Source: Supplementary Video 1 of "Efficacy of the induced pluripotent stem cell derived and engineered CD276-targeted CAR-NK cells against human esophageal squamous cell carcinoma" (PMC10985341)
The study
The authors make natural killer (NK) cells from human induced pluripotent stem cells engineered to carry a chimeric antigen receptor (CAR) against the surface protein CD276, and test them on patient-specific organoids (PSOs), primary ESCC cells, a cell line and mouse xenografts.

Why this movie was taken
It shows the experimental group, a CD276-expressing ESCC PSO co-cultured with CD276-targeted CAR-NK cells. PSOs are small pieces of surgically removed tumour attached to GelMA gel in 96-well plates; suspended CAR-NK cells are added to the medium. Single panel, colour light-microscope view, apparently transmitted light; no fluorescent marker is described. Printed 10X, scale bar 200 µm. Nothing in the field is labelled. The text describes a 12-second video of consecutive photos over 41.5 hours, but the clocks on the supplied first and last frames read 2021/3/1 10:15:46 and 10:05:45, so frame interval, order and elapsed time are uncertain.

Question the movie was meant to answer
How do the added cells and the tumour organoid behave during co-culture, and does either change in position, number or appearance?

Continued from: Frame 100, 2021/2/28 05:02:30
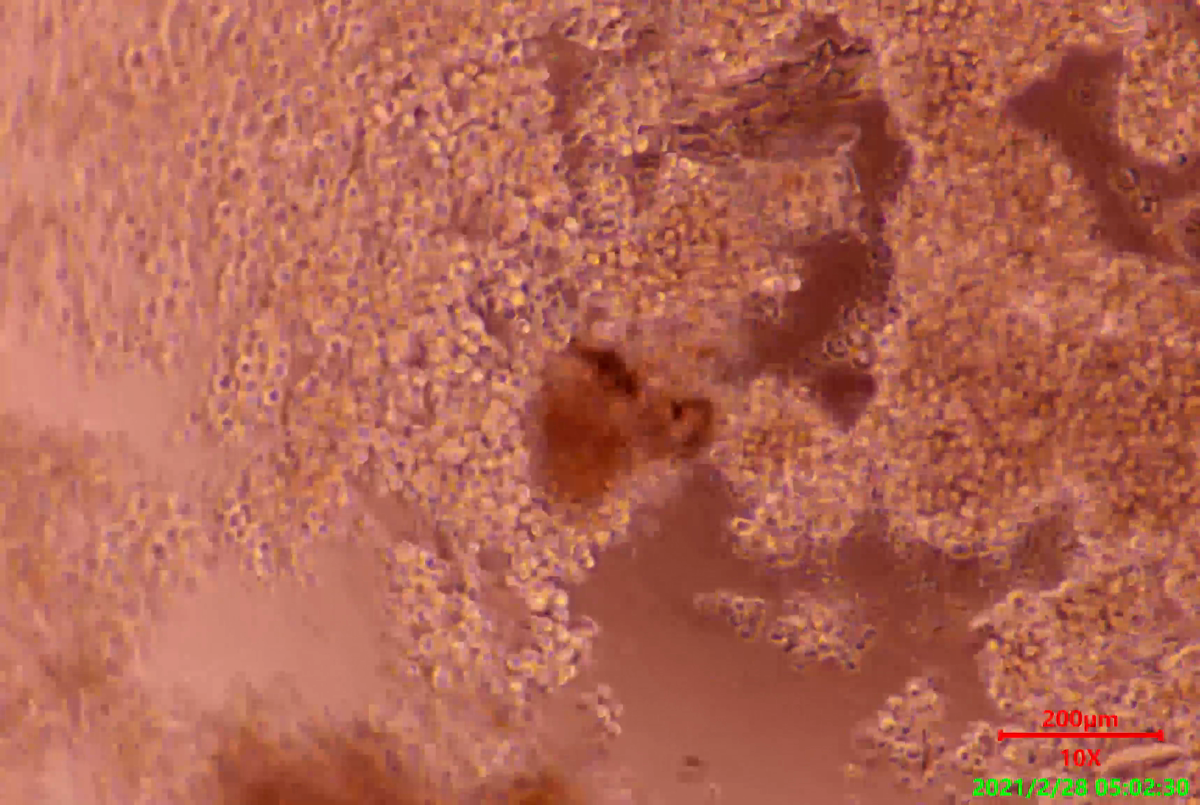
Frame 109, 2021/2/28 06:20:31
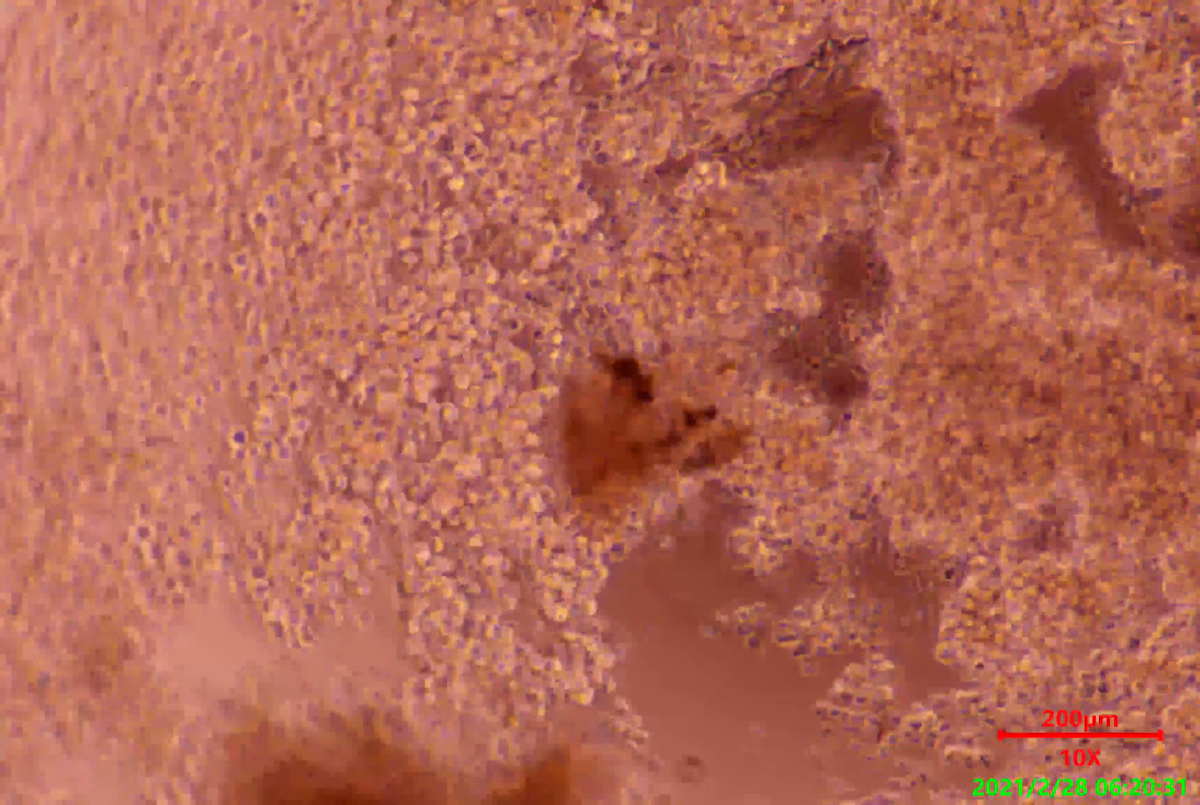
The cells and tissue are now closing in from several sides on the remaining open ground. The layer around the fragment pushes its front onward, while the far sheet's lower lobe and an island beside it move about 60-70 µm the opposite way. The second tissue mass, about 430 µm across, creeps further in from the field's edge and darkens as more of it enters. One uniform flow cannot explain this convergence; spreading, crawling, local eddies or contraction of the gel and layer probably contribute. Above the fragment, the channel to the far sheet pinches shut into separate pockets, and scattered cells appear inside one.

The fragment shifts about another 25 µm in the direction of cell arrival and slows toward the end, perhaps because packed cells ahead resist it. The cells beside it keep pace, so fragment and layer still move together.

The tumour fragment also deforms: its side lobe loses the loop and becomes irregular dark pieces with paler tissue between them, and its rounded core becomes a wedge. Cytotoxic loosening could do this, but crowding, rotation or focus could too. Without a death marker, killing remains unproven, and much of the dense core persists.

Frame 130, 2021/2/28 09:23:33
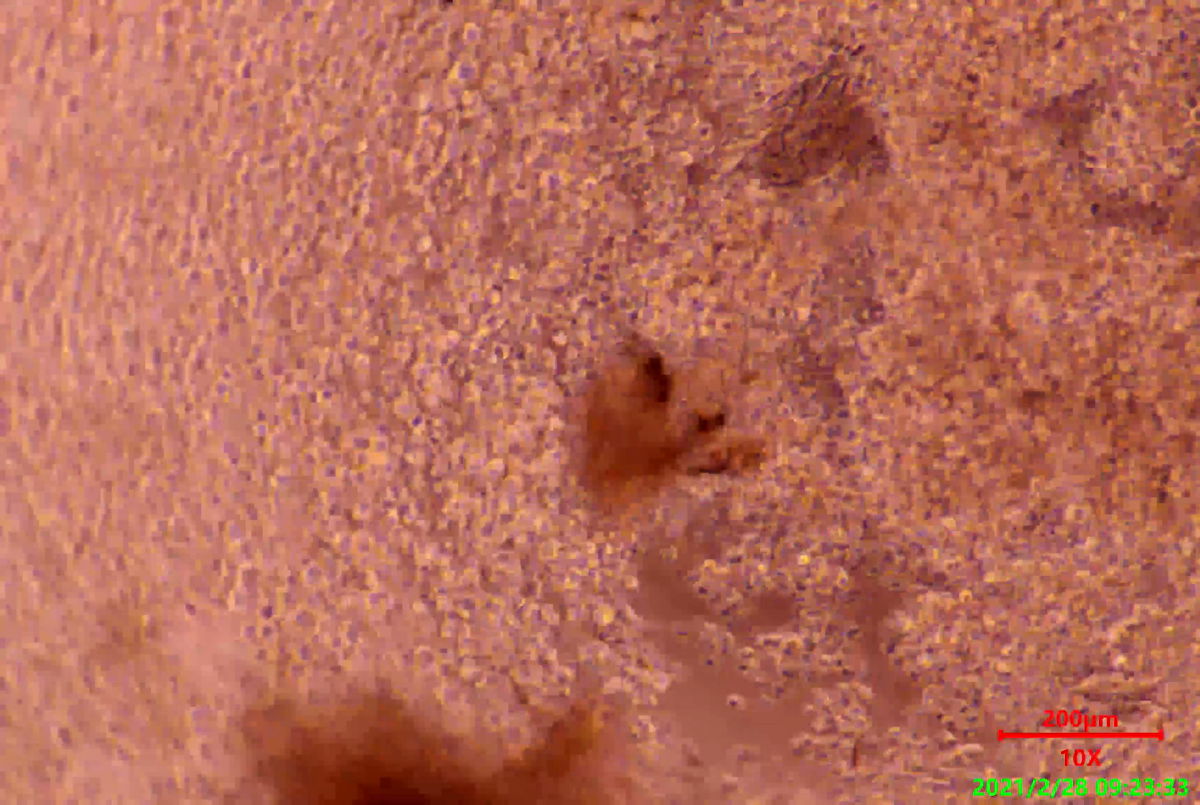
The cells are changing from separate fronts into a nearly continuous carpet, filling most of the remaining open ground over three hours. The layer below the tumour fragment advances about 40 µm, while islands on the far side spread and join it. Pockets between the fragment and the far sheet become grainy with cells and fade largely in place, and the gap within that sheet shrinks to remnants. Filling from within as well as at the edges fits cells settling from above or crawling in, with weaker packing than in the earlier rounded clusters. Division could add cells, but none is visible.

The fragment moves only about 25 µm, much more slowly than before. The second tissue mass shifts sideways with it but also pushes about 40 µm further into the field, toward the fragment. The uppermost pocket keeps its far edge in place while the streaked material on its near side swings inward. These unequal movements make layer or gel deformation likelier than stage drift.

The fragment's wedge-shaped core and side pieces persist despite dense cell contact. This weakens the idea that its earlier deformation began rapid breakdown, though killing without loss of bulk would be invisible here.

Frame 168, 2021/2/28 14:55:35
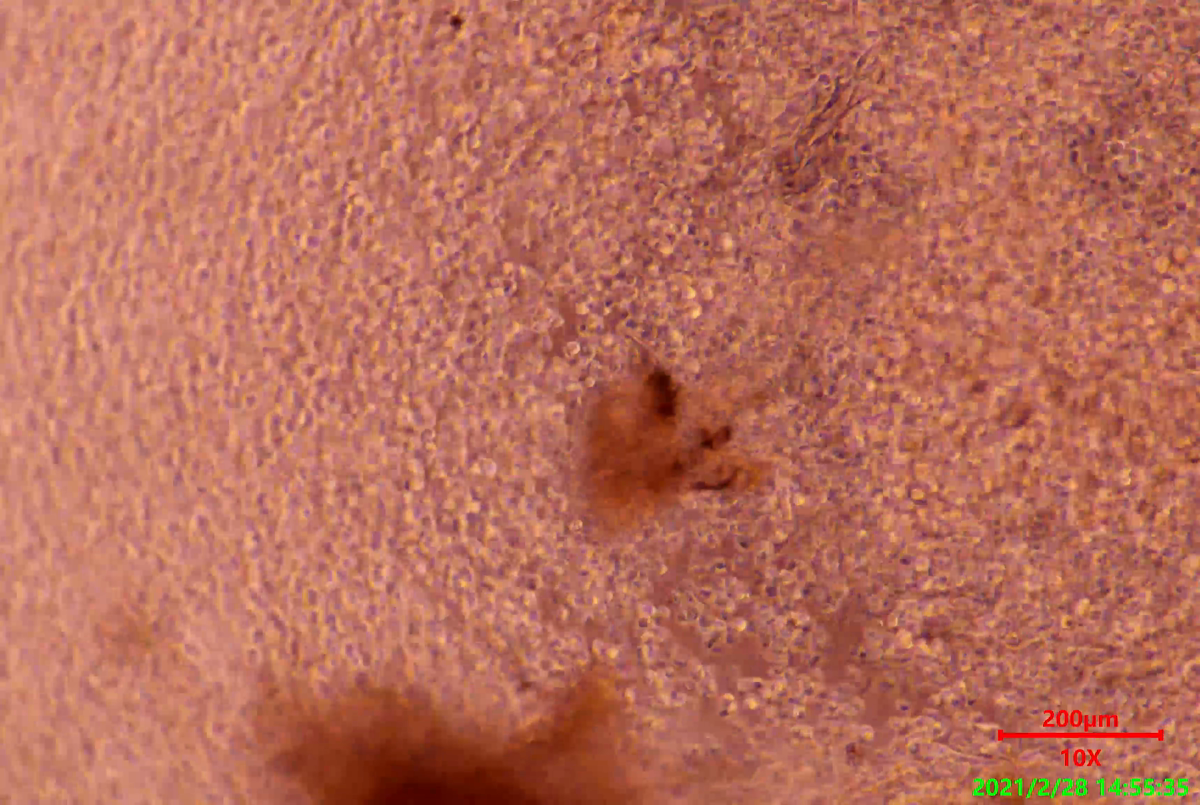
The cells are now spreading out rather than gathering, evening their density across the carpet. Below the tumour fragment, the open ground shrinks over five and a half hours to small patches dotted with single cells. The pockets beyond it turn granular with cells. The far sheet looks paler and more even, as if piled cells had thinned into fewer layers, though focus or lighting could contribute. Small gaps meanwhile open just above the fragment, so local redistribution by crawling or slow flow probably explains some filling. Proliferation is not shown.

In the uppermost pocket, cells cover one side while fine streaks stay in place; these could be elongated stromal cells or wrinkled gel.

The fragment creeps only about 20 µm. Its core persists, but its side pieces look thinner and more broken. That could reflect CAR-NK damage, shearing by neighbours, or sharper focus; without a death marker, slow erosion is possible and rapid destruction is not evident.

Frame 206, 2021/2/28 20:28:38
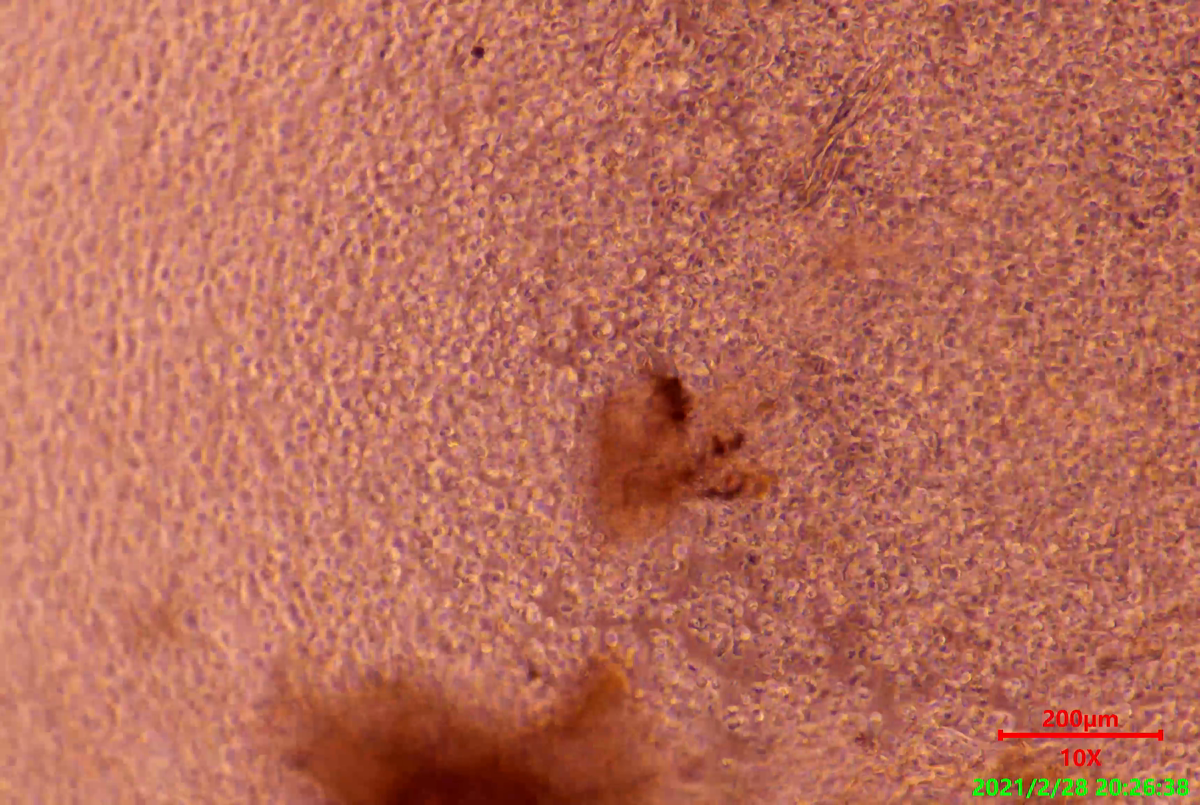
The cells take up nearly all the remaining open ground, and the layer they form now draws together as a whole. Over five and a half hours, the pockets around the fine streaks and toward the far side fill with separate rounded cells. The gaps above the tumour fragment also close, and the patches below it shrink to slivers. The far sheet loses its clumped texture, which fits piled cells spreading out, though sharper focus could contribute. Division is not visible.

The movement is graded across the layer: cells farthest from the sheet travel about 35 µm toward it, those around the fragment about 10 µm, and those in the sheet hardly move. Along the other axis, the small speck moves about 40 µm obliquely inward while the second tissue mass moves about 20 µm and the faint patch beside it 30-40 µm from the opposite side. The layer shortens by about 3% in both directions. Stage drift cannot do this, so the gel or cell layer is probably contracting. The fragment moves about 15 µm with it.

The fragment keeps its core, and its lower side piece again looks looped. My earlier suggestion of slow erosion is therefore weaker, since focus or turning could explain that thinning; killing remains unproven.

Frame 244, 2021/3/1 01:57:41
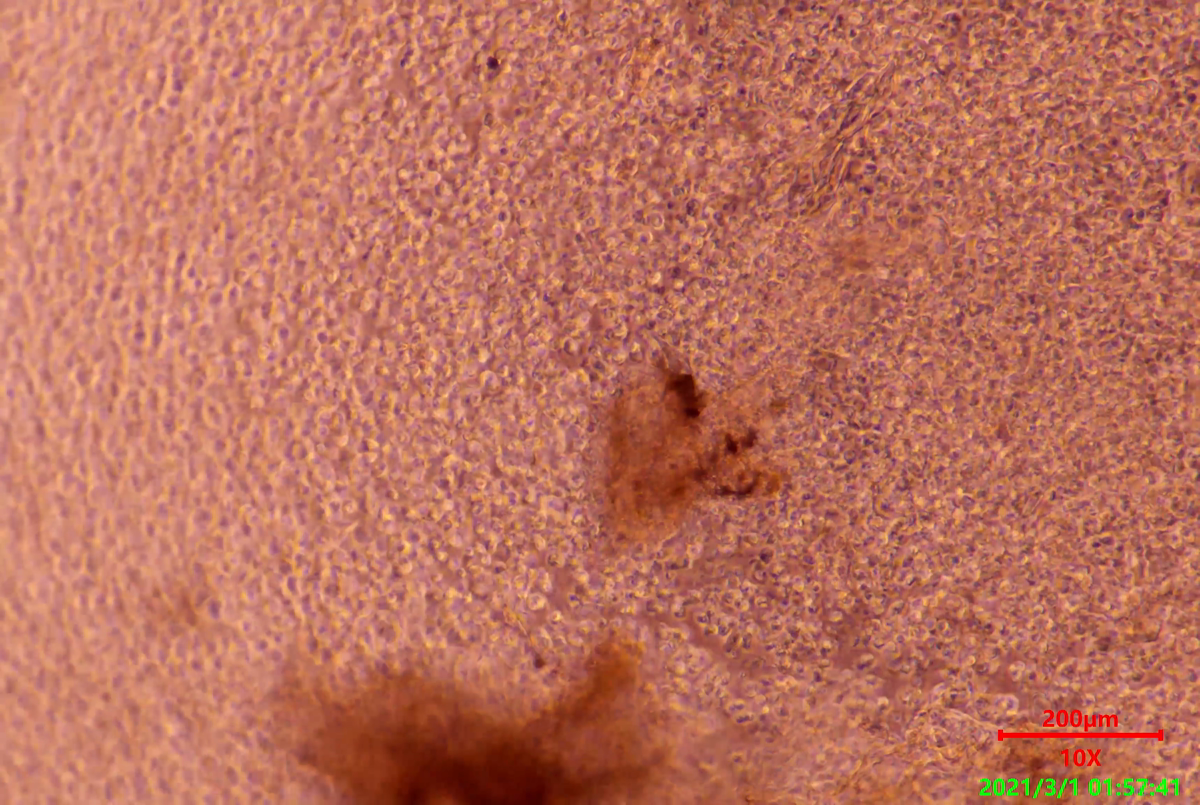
The cells have largely stopped filling space and now hold a packed, even layer that is still being slowly drawn together. Over five and a half hours, individual rounded cells stay close together around the tumour fragment, but a thin cell-poor strip persists between it and the dense mass. Crowding elsewhere is probably not enough to drive cells into that strip; uneven gel or a barrier there could explain why it stays open.

The fragment creeps only about 15 µm. The small speck moves about 20-25 µm with a component toward the fragment's level, while the faint patch by the dense mass moves about 30 µm and approaches that level from the opposite side. The layer shortens by another 2-3% in both directions, a little more slowly than before, which supports gel or layer contraction over stage drift.

The fragment's core looks paler, but its dark tip and side pieces keep their spacing. Neighbouring cells also look sharper, so focus could explain the paling as well as thinning from CAR-NK attack. Breakdown is still not evident.

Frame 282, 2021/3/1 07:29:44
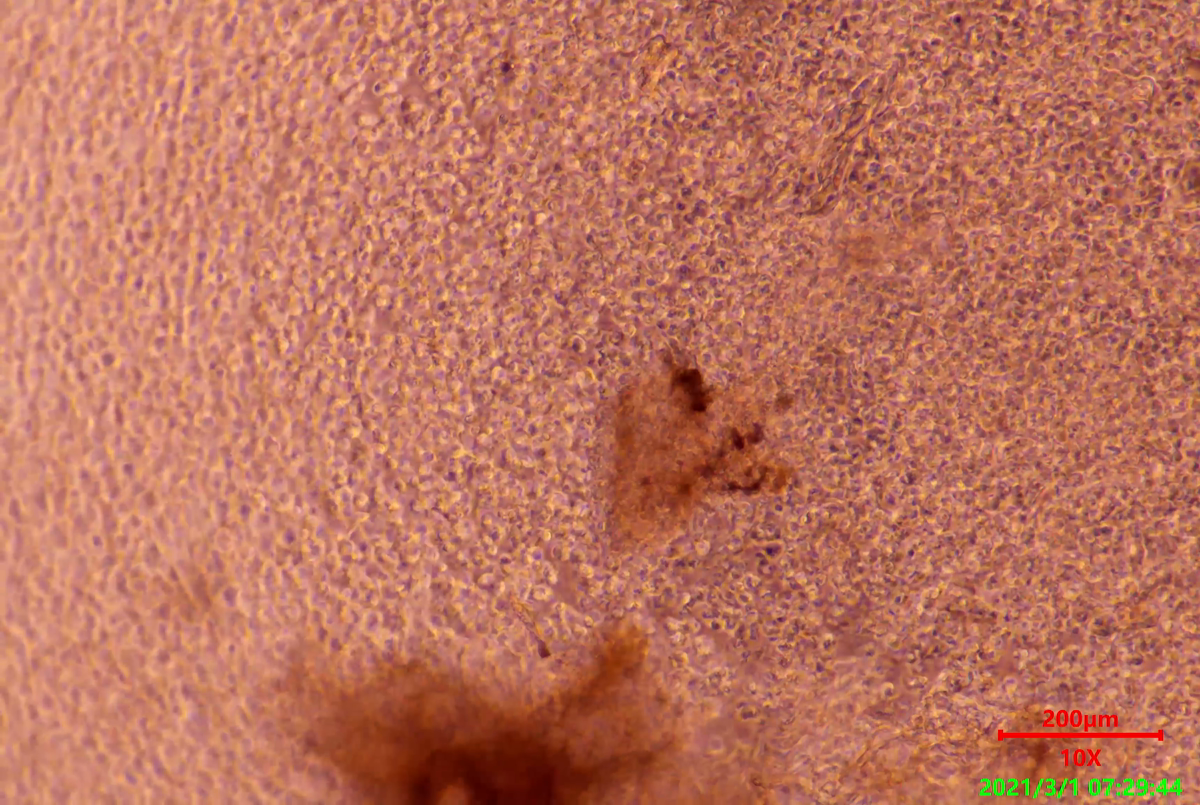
The cells are now fine-tuning a packed layer, slowly populating its last thin spots while its deformation winds down. Over five and a half hours, the cell-poor strip between the tumour fragment and the dense mass becomes dotted with rounded cells and loses its clear edges, though small bare patches remain. A lasting barrier there, as I suggested, is therefore less likely; slow crawling or crowding from the sides could fill it, and no division is visible.

The fragment creeps only about 10 µm. The small speck moves about 15-20 µm and the faint patch beside the dense mass about 25 µm, still with opposing components toward the fragment's level, so mild gel or layer contraction probably continues.

The fragment's core turns grainier, with small dark dots, while its outline, dark tip and side pieces persist. Sharper focus could explain this, as could CAR-NK cells lying on it or loosening tissue. After many hours of contact, no bulk breakdown is evident.

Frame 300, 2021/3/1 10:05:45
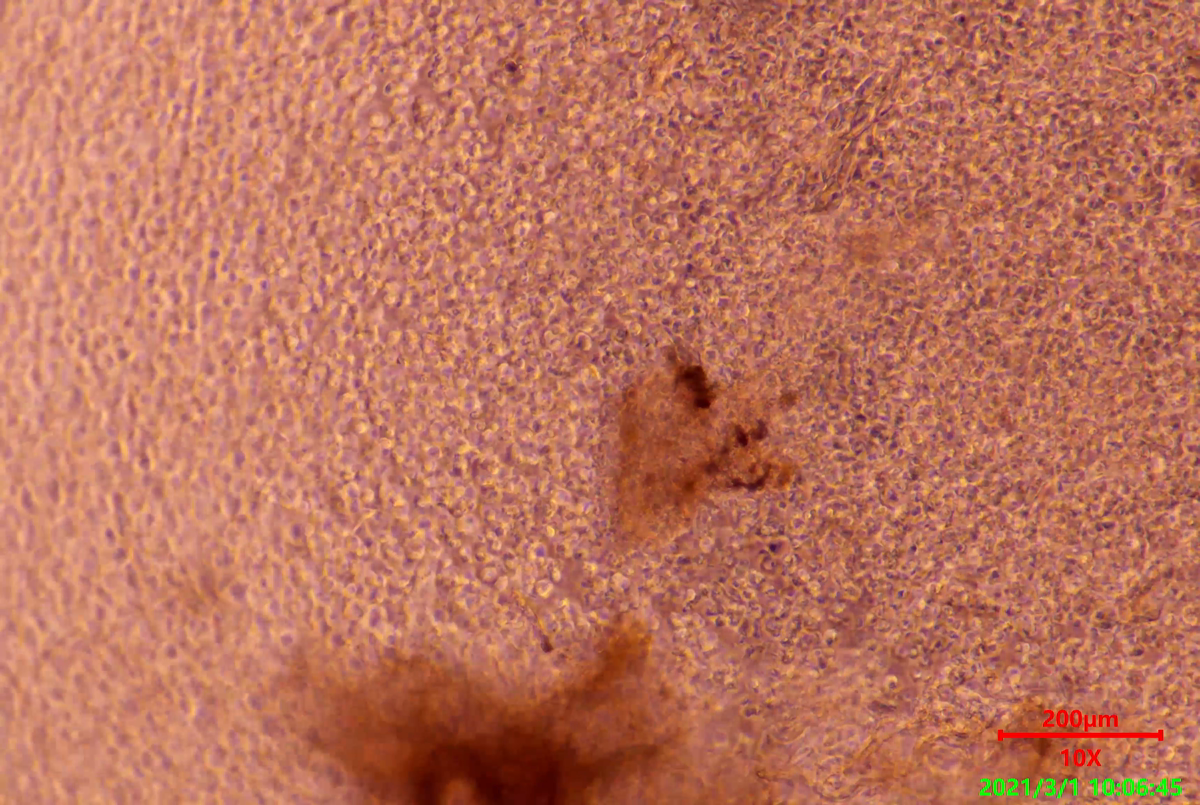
The packed cells keep their spacing around the tumour fragment for about two and a half hours while the whole layer continues to contract slowly. No new island, wave or gap forms. Rounded cells still touch along the fragment's margins, and the small bare patch between it and the dense mass narrows only slightly. Crowding and mutual adhesion probably leave little room for net exchange, although individual cells may still swap places.

The fragment creeps about 6 µm, but the small speck moves about 11 µm and cells farthest from the far sheet about 13 µm, while that sheet moves only a few micrometres. The layer shortens by about another 1%, roughly the rate of the previous interval, so the deformation has not wound down further. The graded movement again fits contraction rather than stage drift alone.

The fragment's core, dark tip and side pieces persist. Over the whole movie, the added cells, probably CAR-NK, change greatly in position and local density, whereas the tumour is displaced and reshaped but never visibly disintegrates. Killing could still occur without bulk loss; showing it needs a death marker, such as the caspase-3/7 dye used in other NK-organoid co-cultures (PMC10375290), and a control without CAR.

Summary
The co-culture works as an adhesive cell population that settles on and around tumour tissue and then draws together with it as one layer. Rounded cells, probably CAR-NK cells, stick to one another, probably through integrins, and are moved by slow flow, gravity or crawling. By the clock, the movie runs about 43 h; its opening image is by that clock the last, and its diagonal stretch is motion blur.

From 27 Feb 14:47 to 22:39, the cells form islands that round up, merge and sometimes detach, and a growing cluster builds against the tumour fragment. By 28 Feb 05:02, a larger wave of arriving cells joins this cluster into a layer, a second dense mass, probably tumour, enters from the field's edge, and the fragment begins to move with its neighbouring cells. The layer fills nearly all open ground by 20:28, then stays packed and slowly contracts to the end. The fragment ends about 130-150 µm from its early position, reshaped and paler but still a coherent piece.

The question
The movie answers this partly. The added cells clearly change position and local density: 17:59 shows islands, 05:02 a joining layer, and 14:55 to the end a packed carpet. Cell number in the field rises greatly, but arriving cells explain much of this; proliferation is not shown.

The tumour fragment clearly changes position and shape. Between 17:59 and 05:02 its side lobe opens, by 06:20 it has a wedge-like core with separate dark pieces, and by 10:05 it looks paler. Much of it persists, so no disintegration is seen. In the study's companion movie of primary ESCC cells, spindle-shaped target cells largely disappear while rounded cells clump as they do here. That supports, without proving, that the rounded cells here are the added ones.

CAR-guided homing and killing are not answered, because there is no cell label, death marker or control in this movie.

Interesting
First, the layer contracts. From 28 Feb 14:55 to 1 Mar 10:05 it shortens by about 8-9% in each direction, and the small speck and the tip of the dense mass come about 13% closer. Convergence may already begin near 05:02, when fragment and dense mass start to approach. Stromal myosin could pull the gel, as cancer-associated fibroblasts do in collagen gels (PMC12385777). I am confident of the convergence, less of its cause; embedded beads, with and without blebbistatin, and gel without tumour or cells would test it.

Second, the cells switch from tight, rounded islands to an even layer. This may mean weaker mutual adhesion, activation by the tumour, or simply crowding. The switch is clear and its cause uncertain. LFA-1 blockade, tracked labelled cells and different seeding densities would separate these.

Third, the fragment's core pales and turns grainy while its dark pieces persist. NK cells could be loosening or entering it, or it could be flattening or coming into focus, since neighbouring cells sharpen over the same hours; I have low confidence in attack. Confocal stacks with labelled NK cells and a caspase reporter, compared with CAR-free NK cells and tumour alone, would test it.

